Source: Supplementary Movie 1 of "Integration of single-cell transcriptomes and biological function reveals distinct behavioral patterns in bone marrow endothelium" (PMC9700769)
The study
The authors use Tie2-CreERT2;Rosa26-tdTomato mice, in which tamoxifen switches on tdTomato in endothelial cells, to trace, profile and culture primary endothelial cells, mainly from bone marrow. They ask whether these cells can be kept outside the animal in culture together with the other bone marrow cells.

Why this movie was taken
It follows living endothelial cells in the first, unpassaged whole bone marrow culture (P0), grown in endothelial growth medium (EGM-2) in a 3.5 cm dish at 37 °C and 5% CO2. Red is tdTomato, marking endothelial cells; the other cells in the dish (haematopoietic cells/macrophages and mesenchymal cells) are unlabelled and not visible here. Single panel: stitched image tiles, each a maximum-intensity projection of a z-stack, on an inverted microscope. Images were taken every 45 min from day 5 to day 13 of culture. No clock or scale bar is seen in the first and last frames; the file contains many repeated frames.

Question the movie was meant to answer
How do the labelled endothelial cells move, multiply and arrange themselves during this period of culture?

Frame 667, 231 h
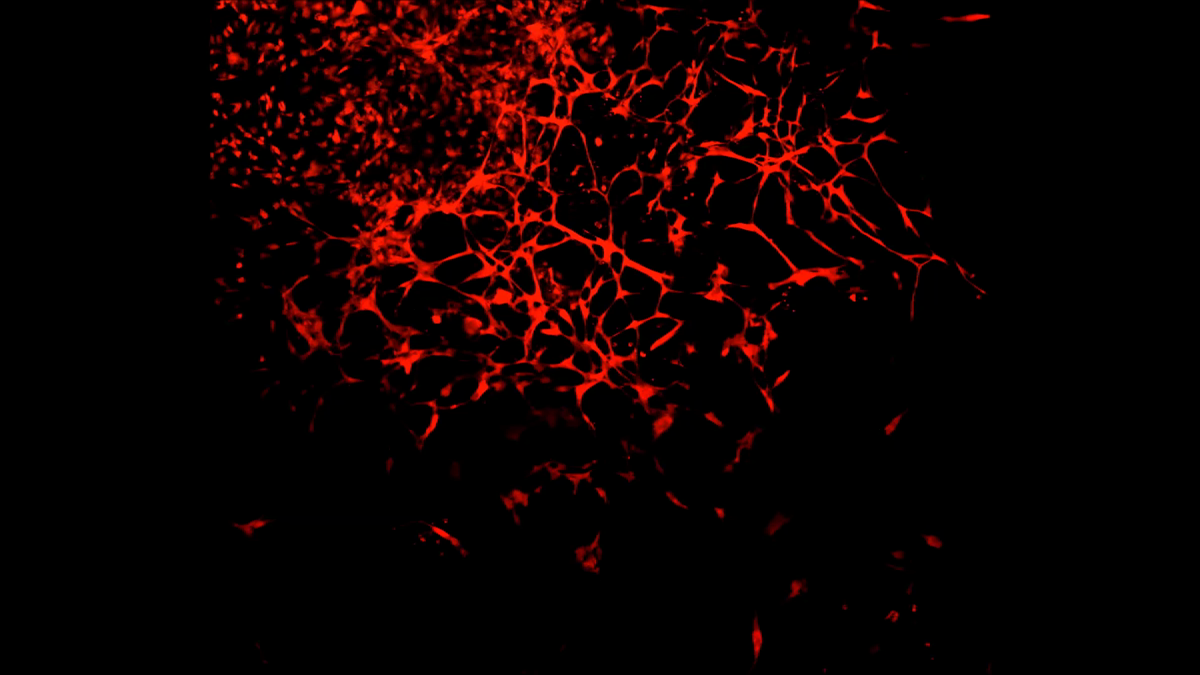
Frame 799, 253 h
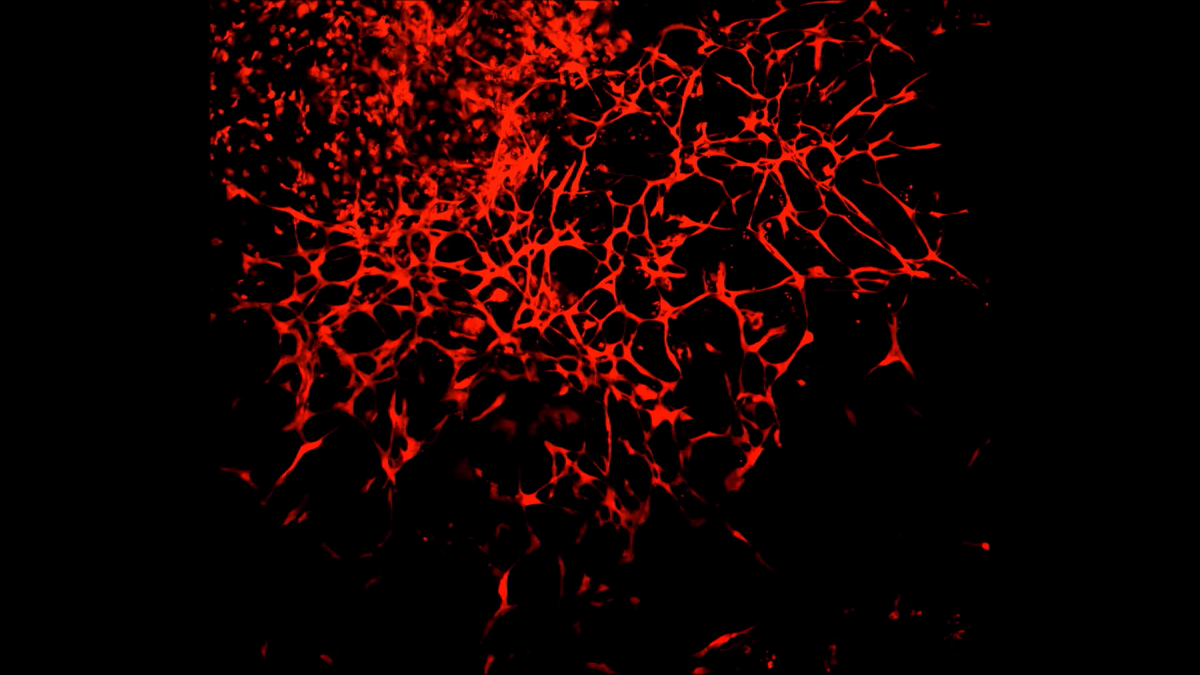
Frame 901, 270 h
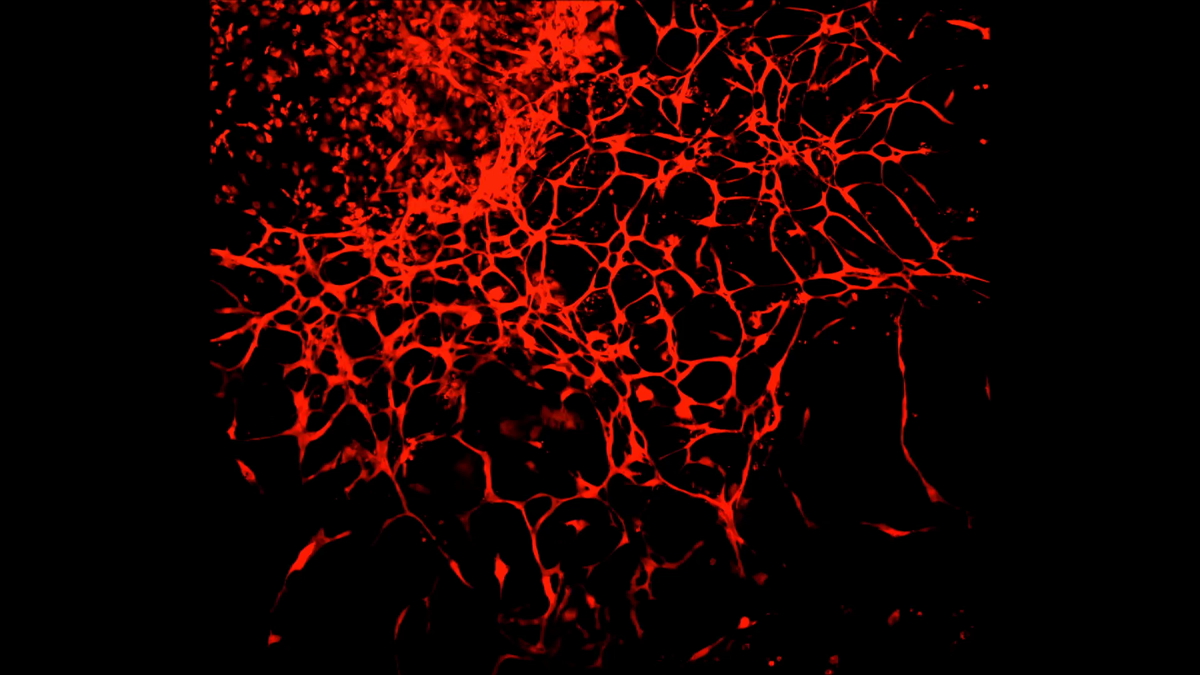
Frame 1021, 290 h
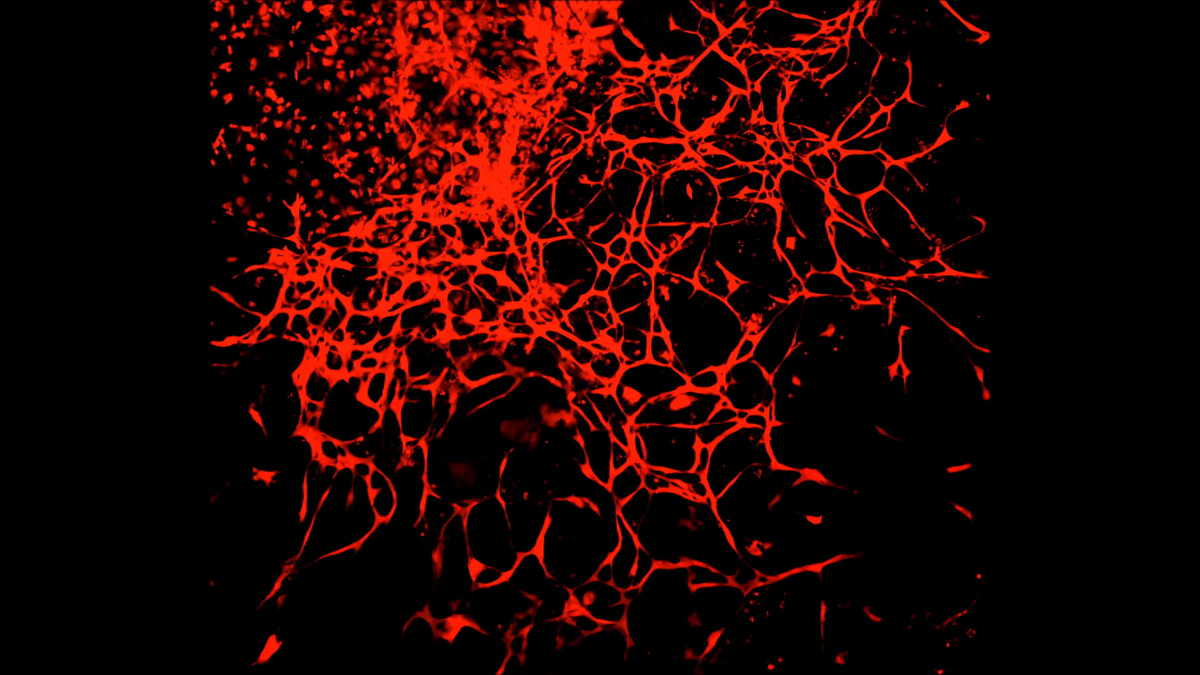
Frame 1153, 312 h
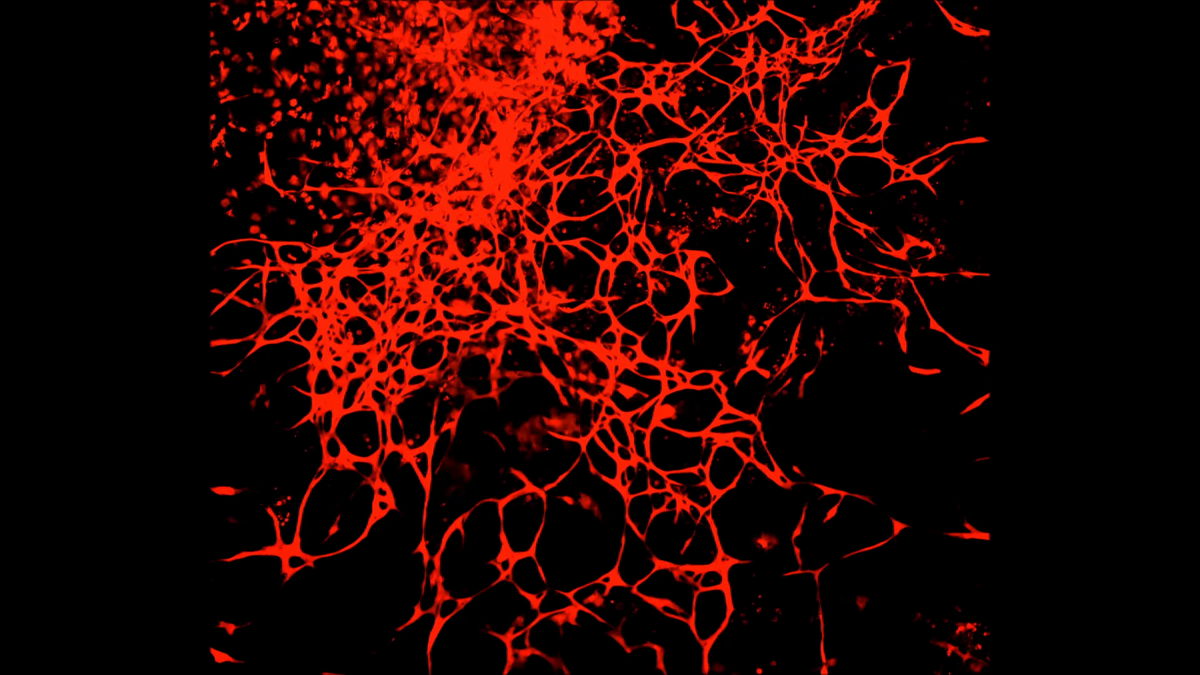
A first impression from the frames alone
Cord cells stretch inside loose-group territory while the cells around them stay compact. Frames: from about 246 h a few long strands cross the loose group's margin and partly enclose patches of compact cells; neighbours touching the strands mostly do not elongate. Inference: the ground there permits elongation, which favours a cell-intrinsic restriction over a wholly non-permissive matrix. The strands could instead lie at a different height above the dish, which the projection would hide. This is a within-dish test that the notes mention but do not exploit.

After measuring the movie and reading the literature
A few network cords enter a compact colony
Late in one culture, three followed endothelial strands grew into the edge of a colony whose compact cells mostly kept their shape; the paper's stained images already show such overlap, and the movie cannot tell whether the ground, the crowding or the cell type keeps those cells compact.

In mouse bone marrow cultures, endothelial cells make webs of cords and colonies of compact cells. The first reader saw late cords enter a colony while the compact cells beside them kept their shape, and argued that the ground permits elongation, so the compact cells are limited from within.

What the argument needs, and this movie cannot give, is the height, origin and type of the strands. It is a maximum projection with one marker.

The observation itself holds on a small count. I followed three strands in one colony. All three crossed the margin; one was seen to let go of the network, and one merged with a body already in the colony. Nearby compact cells were not clearly longer than distant ones, although near was slightly higher in 7 of 11 frames, and they moved about as much (1.16 versus 1.28 px per image). Fifteen tracked cells approached by a strand went from a median aspect ratio of 1.71 to 1.47, with one of fifteen ever exceeding 25 px in length. A cell that joined a strand would have been lost from this count, so recruitment is not excluded.

The inference is not supported. A sharpness test that detects blur could not separate strands from compact cells, so shared ground is not shown. VE-cadherin fills colonies in the paper's stained fields, so packing could keep cells compact, although gaps in this movie stayed black when brightened. Most directly, sorted Emcn-negative cells, the colony type, form cords in Matrigel while Emcn-positive cells do not. That rules out a fixed inability to elongate, but not a type-specific restriction in the dish. I first took the longer colony cells of Movie 2 as further support; after blurring to allow for sharpness, the difference shrinks and can close at day 6, so it is weak.

The simplest account, at about 65%, is that network cells extend over or among a packed colony of another type. The paper's fixed fields show strands across colonies and Emcn-stained strands over and around them. Against a clean split, Emcn also stains the rim of one colony and a small cluster.

The nearest known work is the source paper, the only one opened. It shows the overlap at day 14, not its time course. Left as new are three strands entering and one letting go. Separate z-planes and live labels for both types would settle the question. Timing caution: 193 distinct images at 45 min span about six days, not eight.

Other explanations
1. Strands lie at another height, on the colony or on unlabelled cells: about 50% for at least some strands; compatible with the best explanation; cannot be tested without z-planes. For: maximum projection; some loose cells look blurred beside crisp strands. Against or neutral: sharpness medians overlap, compact 0.326-0.344, strand 0.291-0.327, so strands are if anything slightly less sharp. The measure detects blur (0.336 to 0.242 at sigma 1.5) but depends on object width and clipping.

2. Colony cells elongate locally and join: about 30% for a minority of strands; needs lineage labels. For: 1 of 3 strand tips merged with a body in the colony; a thin elongated cell is present at the margin at frames 911-929 before the vertical strand. Against: most neighbours stay compact, but that test is biased.

3. Packing in a confluent sheet, not type, keeps cells compact: about 45%; compatible with the best explanation; needs density manipulation. For: VE-cadherin fills colonies between the bright bodies; colony-type cells elongate in Matrigel. Against: at gain 6 the black gaps in this movie stayed mostly black, so confluence is not seen here, and the early, sparse Movie 1 colony already had aspect ratio about 1.7.

4. Projection or saturation alone creates the strands: below 5%. They persist, grow and retract over tens of images.

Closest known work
PMC9700769 (source paper; the only paper opened): same culture, same two structures, overlap visible at day 14 with a type marker. Left as new: only the time course of 3 strands entering, 1 seen letting go, and the neighbour-shape measurement in one colony.
Seen only as search summaries, not opened: PMC2672076 (model of elongation, migration and proliferation in sprouting; not two types meeting); PMC6594931 (time-lapse of sprouts leaving endothelial sheets, not entering); PMC4859482 (resting versus migrating cells in one field; contact state, not subtype); PMC6208896 (tip cells within monolayers; no cords crossing colonies).

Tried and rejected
Edge sharpness for height: detects blur, does not separate strands from compact cells. Near-versus-far shape and step length: no clear difference, with near slightly higher in 7 of 11 frames. Strand-approached tracks: only 15 cells, biased by merging. Gain 6 for cytoplasm in the gaps: mostly black. Movie 2 as evidence that colony cells elongate: weakened after blur matching, since the gap closes at strong blur. Fig. 5 whole-well images: too coarse. Literature searches: no closer case in titles and abstracts.

